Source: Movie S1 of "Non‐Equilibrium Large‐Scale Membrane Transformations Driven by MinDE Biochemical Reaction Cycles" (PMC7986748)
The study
The authors reconstitute the E. coli proteins MinD and MinE with ATP on artificial lipid membranes, without cells, and ask whether the proteins' reaction cycle can perform mechanical work. The membranes are first formed on diphenylalanine (FF) dipeptide crystals, which are then dissolved above a coverslip carrying a supported lipid bilayer of the same lipids.

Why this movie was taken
It follows membranes prepared with protein added before the crystals dissolve. Four panels show the same field, left to right: MinD (cyan; in the matching figure 20 mol % EGFP-MinD), membrane (red; Atto655-DOPE), their overlap (whitish where both are present) and bright field. In the matching figure MinD and MinE are each 1 µM. The clock shows minutes and seconds, 00:00 to 05:38, about 2 s per frame. Scale bar 20 µm.

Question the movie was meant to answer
How do the membrane structures, and the MinD on them, behave over time under these conditions?

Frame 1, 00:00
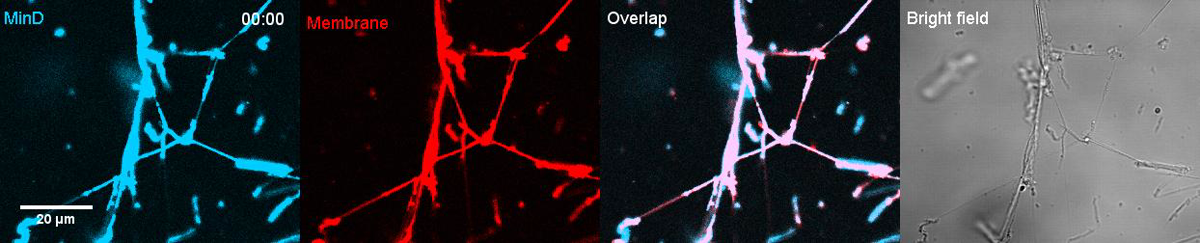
This is a cell-free version of the machinery that positions division in *E. coli*. MinD bound to ATP dimerises and inserts amphipathic helices into the bilayer. It then recruits MinE, which triggers ATP hydrolysis and releases MinD to exchange nucleotide and rebind. On flat bilayers, this cycle is known to produce travelling waves or oscillations. Here the lipid was shaped on dipeptide crystals, and the movie tests whether the cycling proteins can also move or remodel that lipid after the crystals dissolve.

At the start, the membrane is already a network: a thick trunk joined by thin, straight strands that meet at nodes. The straightness suggests the strands are under tension or still supported by residual crystal; one frame cannot decide which. MinD coats most of this network, so much of it is probably in the ATP-bound state. Its coverage is uneven, however: on the strand rising from the central node, dense MinD segments alternate with depleted stretches where the membrane continues. These could be phases of a Min wave, or simply differences in lipid amount. Short detached rods carry strong MinD with comparatively little membrane signal, perhaps protein-rich remnants. Signal saturation could hide MinD gradients on the trunk, so the thin strands should reveal cycling best.

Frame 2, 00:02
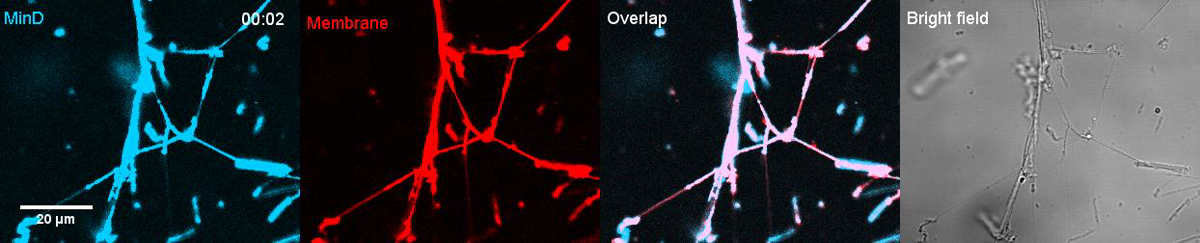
The membrane network is already moving, and unevenly, as if its lower part is being drawn up along the trunk. Over about 2 s the branch points on the lower trunk rise about 2.3 µm, roughly twice as far as the trunk's upper fork, so the trunk itself shortens. The central node rises about 0.9 µm and the upper node about 0.6 µm, while detached beads stay in place, which rules out stage drift. Probably the network is relaxing tension as crystal support disappears, or being pulled by Min activity or local flow; one step cannot separate these.

The MinD pattern moves with its membrane. The depleted stretch above the central node keeps about the same length, and the dense segments on either side shift with the node. These gaps look like stable differences in protein coverage, but 2 s is too short to judge cycling: in cells the Min oscillation takes roughly a minute (PMC6117030).

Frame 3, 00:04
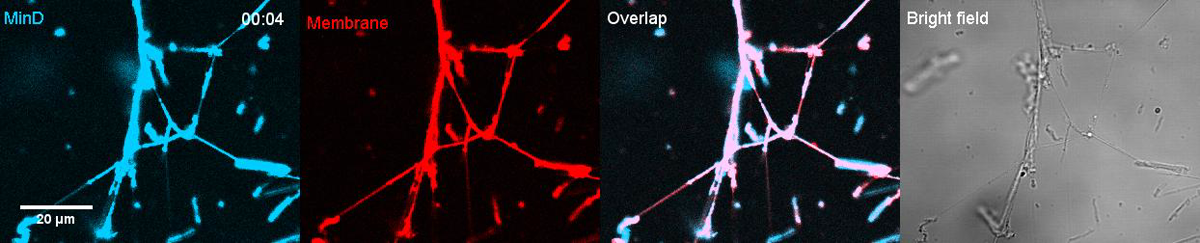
The lower trunk keeps retracting, somewhat more slowly. Its branch points, lattice opening and attached beads move together about 1.5 µm toward the upper trunk, roughly 0.75 µm/s against 1.1 before. Because these features keep almost the same spacing while the trunk's upper fork rises only about half as far, part of the shortening lies between them. The central node follows by about 0.6 µm, and its cross-strand to the trunk becomes shorter and flatter. The strand running to the lower left foot appears to lengthen instead, since its foot stays near its old position while its trunk end is drawn away. This favours tension passed through a connected network; nearby free rods and a particle hardly move, though those may rest on the surface and would not report flow above it.

MinD still travels with its membrane. The gap above the central node keeps nearly its length as the node approaches. Probably lipid tension or continuing loss of crystal support drives the motion; MinDE work remains possible but untested here.

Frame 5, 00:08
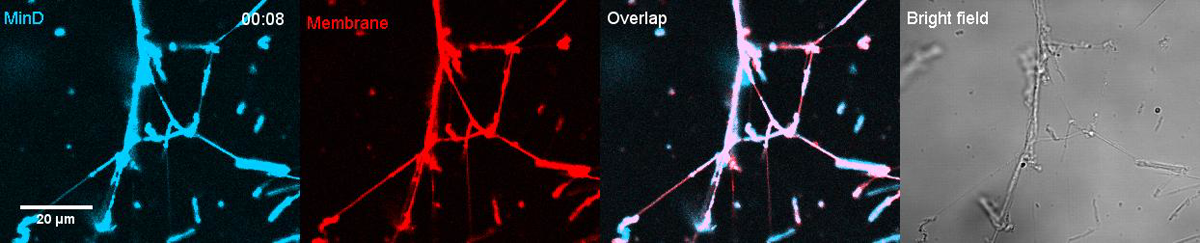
The lower trunk is still being drawn toward the upper trunk, a little more slowly: its branch points move about 2.5 µm in 4 s, roughly 0.6 µm/s. The trunk's upper fork and the upper node rise only about 1 µm each, so the trunk keeps shortening while its upper part is also being pulled. The central node follows by about 0.6 µm, and its cross-strand to the trunk flattens further. A side stub at the trunk's base, previously hanging downward, swings outward and shortens in view, as a loosely held branch would on a moving support.

A thick defocused rod floating above the network drifts several micrometres sideways and upward. It shows only weak, blurred MinD and is plainest in bright field, so it is probably a free crystal. Its drift means that flow above the surface could contribute to the pulling.

MinD-depleted stretches beside the central node keep their places between the same dense segments as the network moves. MinD's weaker signal on the side stub is probably a tilt out of focus.

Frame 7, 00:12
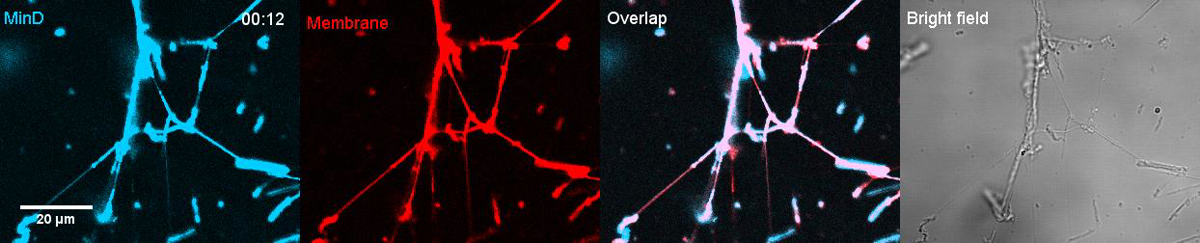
The network is still being pulled upward, and faster again. The lower trunk's branch points rise about 3 µm in 4 s, about two-thirds of it in the second half. The trunk's upper fork and the upper node rise roughly 1 to 1.5 µm while detached particles stay put, so part of the pull originates beyond the field, in addition to shortening along the trunk.

The cross-strand's trunk end rises faster than the central node, levelling it. The strand lifts past a hooked segment that keeps its height, opening a small gap. This thick piece was therefore probably at least two adhering membrane elements, now separating, though overlap in depth could mimic this.

The defocused rod beyond the trunk now drifts mainly sideways, weakening simple shared flow. The MinD-depleted gap above the central node moves with its strand and changes little in length.

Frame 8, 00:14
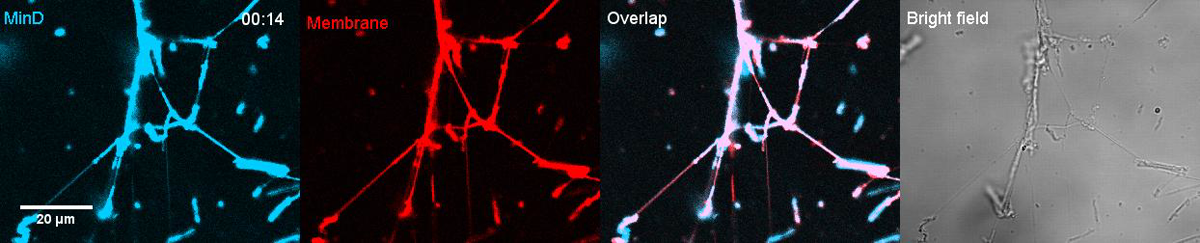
The trunk is now being drawn upward almost as a single piece. Its upper fork, a bead on its flank and its lower branch points all rise about 1 µm in 2 s while detached particles stay put. In this step most of the pull therefore enters from beyond the field. Over the first 14 s, however, the lower branch points have risen about 10.5 µm and the upper fork only about half that, so the visible trunk has itself shortened by about 5 µm. The central node rises about 0.7 µm and the upper node about 0.3 µm, likely because their other strands restrain them.

Between trunk and central node, the cross-strand peels further from the hooked segment, which stays in place. The widening gap supports two adhering membrane elements coming apart. The short strand beside the hook now ends in a MinD-poor membrane stub, distinct from a nearby thin thread.

The side stub at the trunk's base shows a tip rich in both MinD and membrane, so its earlier weak MinD was probably a loss of focus. MinD-depleted gaps still travel with their strands.

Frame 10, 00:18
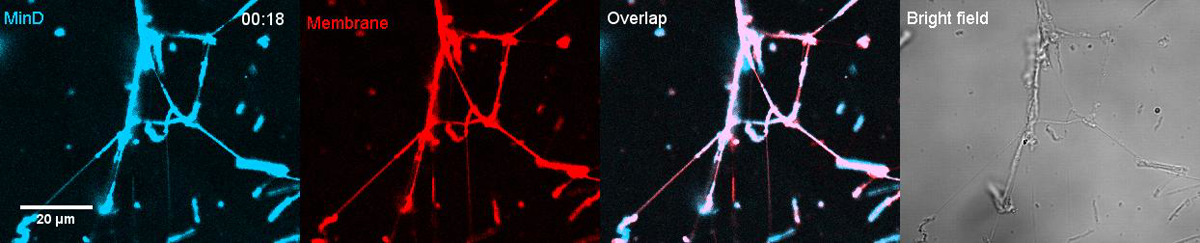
The network is still being hauled upward, with less mismatch between trunk and nodes. The lower trunk's branch points rise about 1.6 µm in 4 s, slower than earlier, while the central and upper nodes each rise about 1 µm. The stout rod anchoring the central node's right-hand strand stays put, so that strand must lengthen slightly, consistent with tethers resisting a pull from beyond the field.

The hooked segment opens into a clearer U. Its bottom keeps its height as the cross-strand lifts away, and its right side stays joined to the short strand from the central node by a thin arm, which is being stretched upward as that strand rises. The MinD-poor stub there first leaned toward the hook, then disappeared as a separate end; it was probably drawn or folded into this junction, or left focus. The hook therefore looks like a stationary piece, peeling from the cross-strand but still joined to the short strand.

MinD-depleted stretches on the thick strands again ride with their membrane.

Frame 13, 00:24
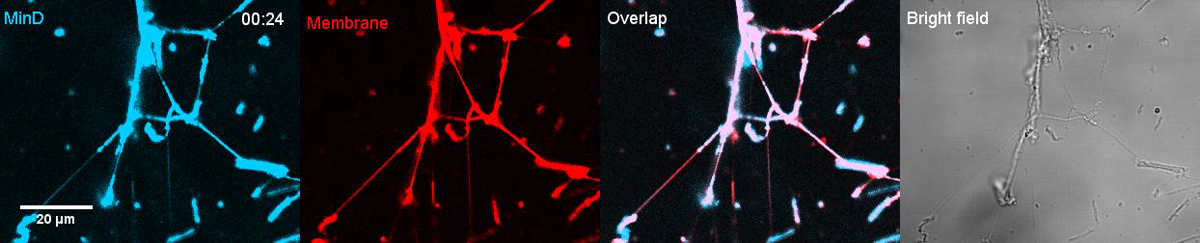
The network is still being drawn upward, but the pull is weakening: the lower trunk's branch points and foot rise about 2 µm in 6 s, roughly 0.3 µm/s. The central node gains about 0.6 µm. Tethers taking up load, or a fading pull from beyond the field, would both fit; with earlier reversals in pace, this may not last.

The hooked segment stays behind. Its left arm now stands clear of the rising cross-strand, and its right side keeps its height while the short strand lifts away, leaving a thin MinD-bearing link between them. The hook is perhaps held by the surface, and this last contact is being stretched.

The cross-strand's trunk half shows faint, patchy MinD over continuous membrane, probably exposed by peeling or slightly out of focus. Dense segments elsewhere keep their places. The diffuse MinD haze around the network, however, dims on both sides, falling by roughly a tenth on the trunk's outer side, while the membrane background does not. This could be MinD leaving the supported bilayer beneath, as in the depleted phase of a Min wave.

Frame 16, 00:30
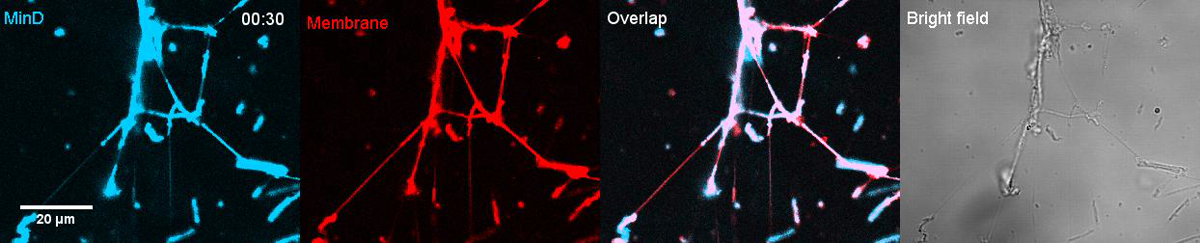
The network's MinD-rich link to the hooked segment has now parted: it was drawn finer and gave way between 00:28 and 00:30. The hook stays where it was, supporting the idea that it is held from below. The strand keeps a MinD-bearing stub that swings into line beside the long thin thread. The central node does not jump upward on release, so this link probably carried little of the network's load.

The trunk's pull has not faded further: its lower branch points rise about 1.9 µm in 6 s and its foot nearly 3 µm, while the central node rises only about 0.3 µm, restrained by its anchored right-hand strand.

MinD falls by nearly half on the thread to the lower left foot while its membrane signal rises slightly, and the diffuse haze on either side of the network stays low. Stretching or tilt would have dimmed the membrane too, so this is probably MinD release, the depleted phase of a Min cycle passing over thin threads and supported bilayer alike. Dense segments keep their MinD. A narrow MinD-poor gap opening on the right-hand strand could be release or stretching.

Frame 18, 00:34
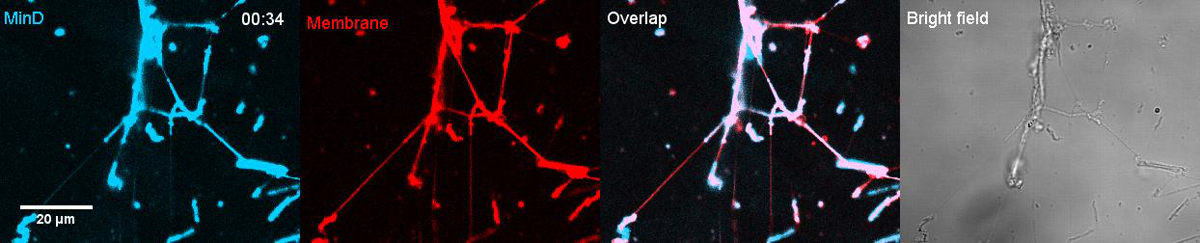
The pull on the trunk is slowing. The lower branch points rise about 0.9 µm in 4 s, about two-thirds of it in the first half, and the central node hardly moves, whereas the upper node still climbs about 1 µm. The tethers may be approaching balance with the pull, though the pace has recovered before.

The load appears to stretch the thin membrane rather than the thick segments. Between the upper node's MinD-rich segment and the central node, the MinD-poor stretch lengthens by about 1 to 1.5 µm while the segment keeps its length. Below the trunk, a membrane-rich thickening on another thread recedes from the network, possibly a lipid reserve being drawn out.

The trunk's tail shortens by about 1 µm as its foot rises about 2 µm. In bright field, a MinD-poor arm beside the foot has folded against the tail.

The lower-left thread now carries its least MinD, over undiminished membrane, and MinD is also leaving the thread right of the trunk. The haze either side remains low. MinD release is therefore spreading among thin membranes, consistent with a passing Min wave rather than an effect of the pull. The detached hook stays put.

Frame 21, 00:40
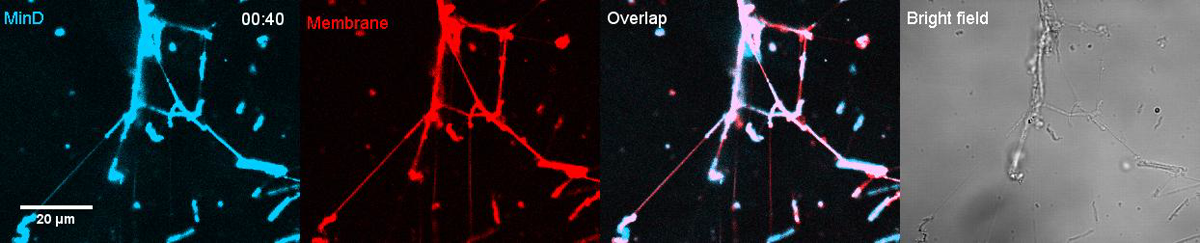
The pull is now redistributing among the strands instead of lifting everything together. The trunk rises only about 1 µm in 6 s and the central node stays in place, but the upper node reverses, dropping about 2 µm and shifting toward the trunk after 00:36. Its strand toward the field edge remains visible, so that outer tether has probably slackened or lengthened rather than snapped.

The descending node carries a MinD-rich segment of nearly constant length, while the MinD-poor membrane between it and the central node shortens by nearly 2 µm. This supports the thin, MinD-poor membrane being the compliant part; whether MinD stiffens the rest is untested.

Between 00:38 and 00:40 the stub below the central node withdraws to its bead, probably tube retraction, though it may have left focus.

MinD roughly doubles on the lower-left thread while its membrane signal is unchanged, so MinD is rebinding there rather than the thread returning to focus. Over the same seconds the thread right of the trunk becomes nearly bare. The two threads are thus in different phases of binding and release, as expected if a Min wave reaches them at different times.

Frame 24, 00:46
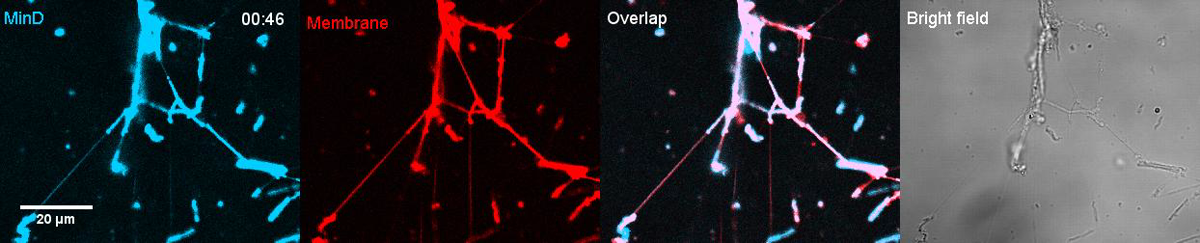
The pull lifts the network together again: the trunk's lower junctions rise about 1.3 µm in 6 s, and the central node, stationary in the last interval, rises nearly 1 µm. The hook and the stout rod anchoring the right-hand strand stay essentially in place, so this is not stage drift, and that strand is probably still yielding a little. The upper node's fall has stopped, suggesting that its outer tether again bears load.

Most of the length change falls in MinD-poor membrane. Between the upper and central nodes, the sparse stretch shortens by a further 1 µm or so. On the trunk's tail, the foot climbs about 2.4 µm, twice as far as the trunk, as its thin neck shortens by roughly 1 µm while the MinD-rich tip keeps its length. Neck retraction, perhaps driven by membrane tension, is likely, although tilt of the neck alone remains possible.

MinD continues to load the lower-left thread, and the haze on both sides of the network refills. The binding phase of the Min cycle is therefore sweeping back over the bilayer while the network moves, without any obvious link in timing between the two.

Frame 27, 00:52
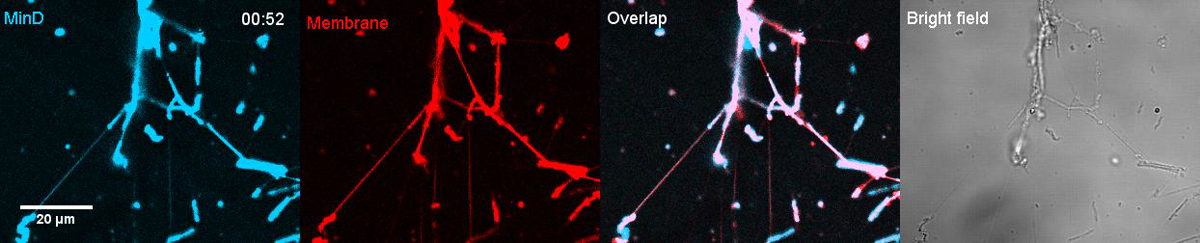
The upper node has lost restraint for a second time. It rises about 0.6 µm until 00:50, then within 2 s drops nearly 2 µm and swings toward the trunk by about 1.5 µm. Its outer strand, visible until then, is no longer seen beside it, so that tether probably detached or broke, though it may have left focus. A fine membrane thread to a bead at its side remains.

The trunk's lower junctions rise about 1.3 µm and the central node about 0.9 µm, while a free bead and the hook stay put. Between the two nodes, the MinD-rich segment keeps its length but shifts toward the central node: the MinD-poor membrane below it shortens by about 2 µm, while that above it first lengthens, then shortens as the upper node falls. Such sliding fits lipid being drawn along the thin tube. The depleted gap above the central node stays unchanged.

MinD is meanwhile high on the lower-left thread and returns to the thread right of the trunk, so the cycling population is again in its bound phase.

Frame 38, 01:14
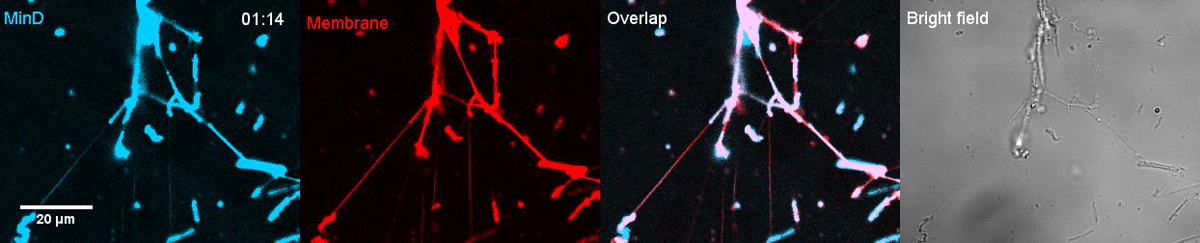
The network's motion slows and becomes a creep. The trunk's lower junctions rise about 1.5 µm in 22 s, roughly 0.07 µm/s, several times slower than before, and the central node about 0.6 µm. The hook and nearby free beads stay put, so this creep is still real motion.

The foot of the trunk's tail climbs about 2 µm, mostly by 01:00, as its small trailing end is drawn into a rounder tip. This favours neck retraction, because rounding suggests lipid or surface tension drawing in a loose end.

The upper node does not fall further. Its outer tether may be gone, but a faint membrane thread toward a bead at its side could still restrain it. The MinD-rich segment below it now moves about 0.7 µm toward it at constant length, reversing its earlier slide.

A defocused particle drifts about 10 µm, mainly sideways, so flow at its height does not match the network's upward creep.

MinD stays bound to the lower-left thread until about 01:10, then starts to fall over constant membrane, while the haze on both sides dims. A second release phase is beginning, roughly 45 to 50 s after the first.

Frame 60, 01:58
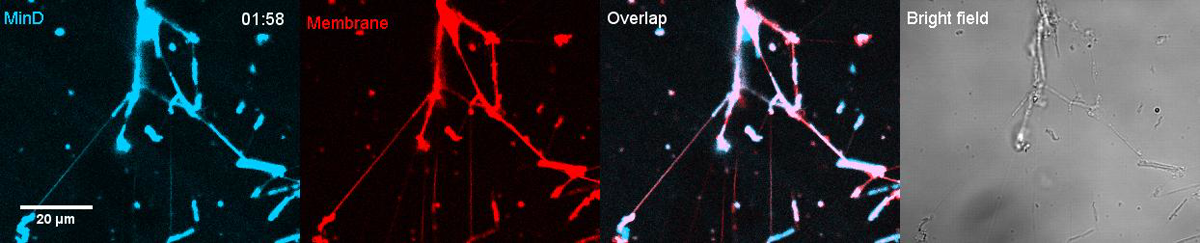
The network keeps creeping: the trunk's lower junctions rise about 1.5 µm in 44 s, beside a stationary hook and free bead. The central node instead steps sideways by about 0.6 µm, away from the trunk, at 01:18 to 01:24, when the tail's foot also makes a quick rise. The foot climbs about 1.7 µm by 01:36, then stalls. As the neck shortens, its MinD gap narrows and is nearly bridged.

MinD completes a second cycle on the thin membranes. It leaves the lower-left thread by about 01:26, roughly 55 s after its previous minimum, and refills it by 01:58. The thread right of the trunk is nearly bare around 01:30 and then refills, whereas the one directly below the trunk runs out of step with both. The thin link above the central node loses most of its MinD by 01:38 and partly regains it. Membrane persists throughout, and the dim zone in the haze crosses the bilayer from beneath the trunk outward. Travelling release and rebinding therefore explain these changes better than focus. The dense segments keep their MinD.

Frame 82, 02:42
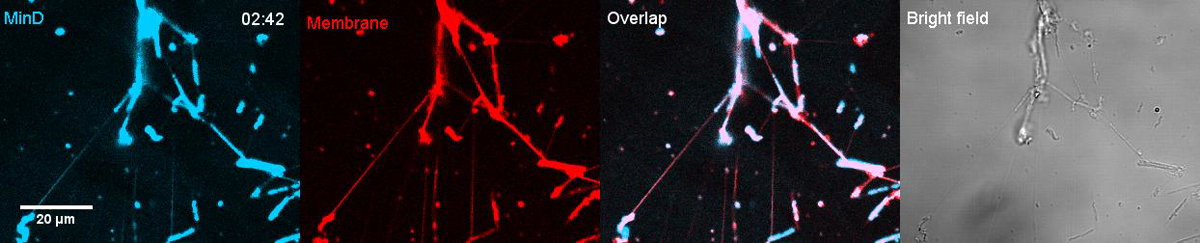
MinD completes another cycle on the thin membranes while the network creeps and begins to sway. Over 44 s the trunk's lower junctions rise about 1.2 µm and the tail's foot nearly 2 µm, with a quick step near 02:10. The lower trunk first leans about 0.4 µm away from the hook, by 02:20, then about 0.7 µm toward it by 02:42, and the central node steps 0.3 µm the same way near 02:28. The hook and free beads stay still.

MinD is almost absent from the lower-left thread at about 02:20 and has largely returned by 02:42. The thread right of the trunk is barest around 02:24 and the link above the central node around 02:28, while the thread directly below the trunk is loading. Their membrane persists, and bare phases on the lower-left thread recur about every 54 s. The haze darkens and refills in moving bands, so this is a Min wave passing over the threads and the bilayer, not a field-wide dip. When the lower-left thread is bare the trunk leans toward that thread's foot, which could mean that MinD binding changes the thread's tension. Dense segments keep their MinD, perhaps because their coat exchanges slowly or saturation hides small losses.

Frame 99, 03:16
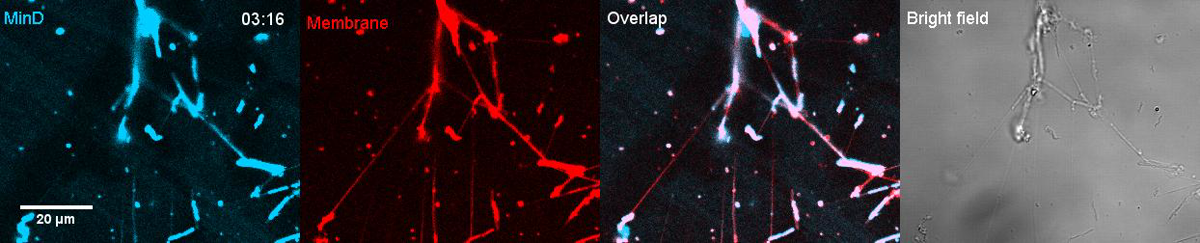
MinD leaves the lower-left thread again, in step with a sideways swing of the trunk. Its MinD falls from about 02:50 to a minimum near 03:14, and the link above the central node follows, although membrane remains on both. Meanwhile the thread directly below the trunk gains MinD, and the thread toward the hook is well labelled around 02:54 to 03:12. These opposite changes fit release and rebinding at different phases, not bleaching or focus.

MinD also thins on the neck of the tail, the upper node and the tapered end of the dense segment below the link, so release may reach the edges of thicker membrane.

As the lower-left thread empties, the lower trunk swings about 0.9 µm away from the hook, back toward that thread's foot, and rises about 0.6 µm; the hook and beads stay put.

The diffuse MinD haze now shows broad bright and dark bands, spreading outward from the trunk on its outer side at roughly 1 µm/s. They are probably Min waves on the supported bilayer. The membrane background brightens evenly around 03:12, so the haze's absolute brightness is less reliable than its moving pattern.

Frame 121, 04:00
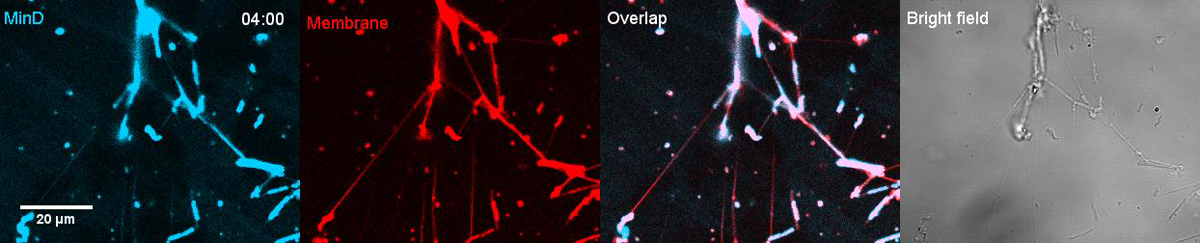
MinD keeps cycling on and off the fine membranes in a staggered order, as a travelling Min wave passes. Of two threads below the network, about 10 µm apart, the one nearer the trunk carries most MinD by about 03:10 to 03:30 and its neighbour at about 03:30 to 03:44; both then fade while their membrane remains. A band in the MinD haze shifts the same way, reaching the rod beyond by about 04:00 and leaving a darker area behind. This implies roughly 0.6 to 1 µm/s, close to the order of 1 µm/s given for Min waves in vitro (PMC6117030).

MinD also returns to the lower-left thread and, by 03:46, to the thread toward the hook, so its loss is reversible, which favours release and rebinding over bleaching.

The network moves with this rhythm. The lower trunk swings about 0.8 µm toward the hook by 03:42, as the lower-left thread reloads, then starts back. The central node steps about 0.6 µm sideways and drops a similar amount between 03:26 and 03:34. The hook and beads stay still and the dense segments keep their MinD. The coupling suggests that cycling MinD alters tension in the threads, though this correlation does not prove it.

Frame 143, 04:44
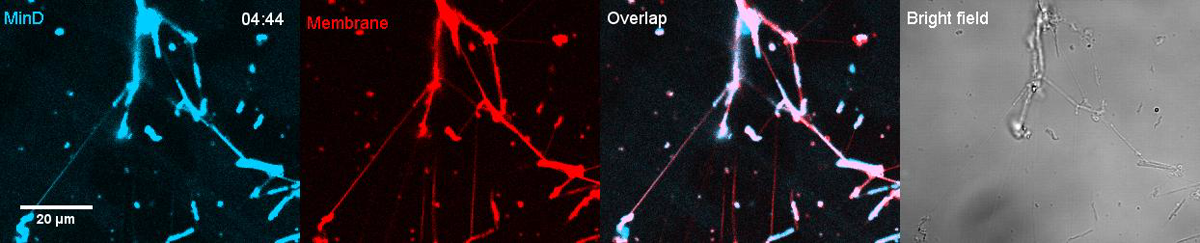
MinD goes through another round of binding and release on the fine membranes, and the network moves visibly with it. The two threads below the network regain MinD by 04:08 to 04:14, stay labelled until about 04:30, then nearly lose it by 04:44 while their membrane remains. The repeat comes roughly 45 to 55 s after the last, and a dark band in the haze follows. Their labelling overlaps this time, so these two threads give no speed. MinD builds up on the lower-left thread as they fade.

The central node drops about 1.4 µm and shifts about 0.8 µm toward the stout rod between 04:22 and 04:44, its largest movement in several cycles. The right-hand strand joining them shortens by about 1.5 µm, from 20 to 18.3 µm. MinD on this strand is sparse and beaded beside the node at about 04:16 to 04:22, then thickens strongly as the strand shortens, much more than its membrane signal does. The lower trunk also swings toward the hook and back, while hook and beads stay put. This is the strongest sign yet that MinD cycling goes with force on the tubes, but without a MinE-free comparison it remains a correlation.

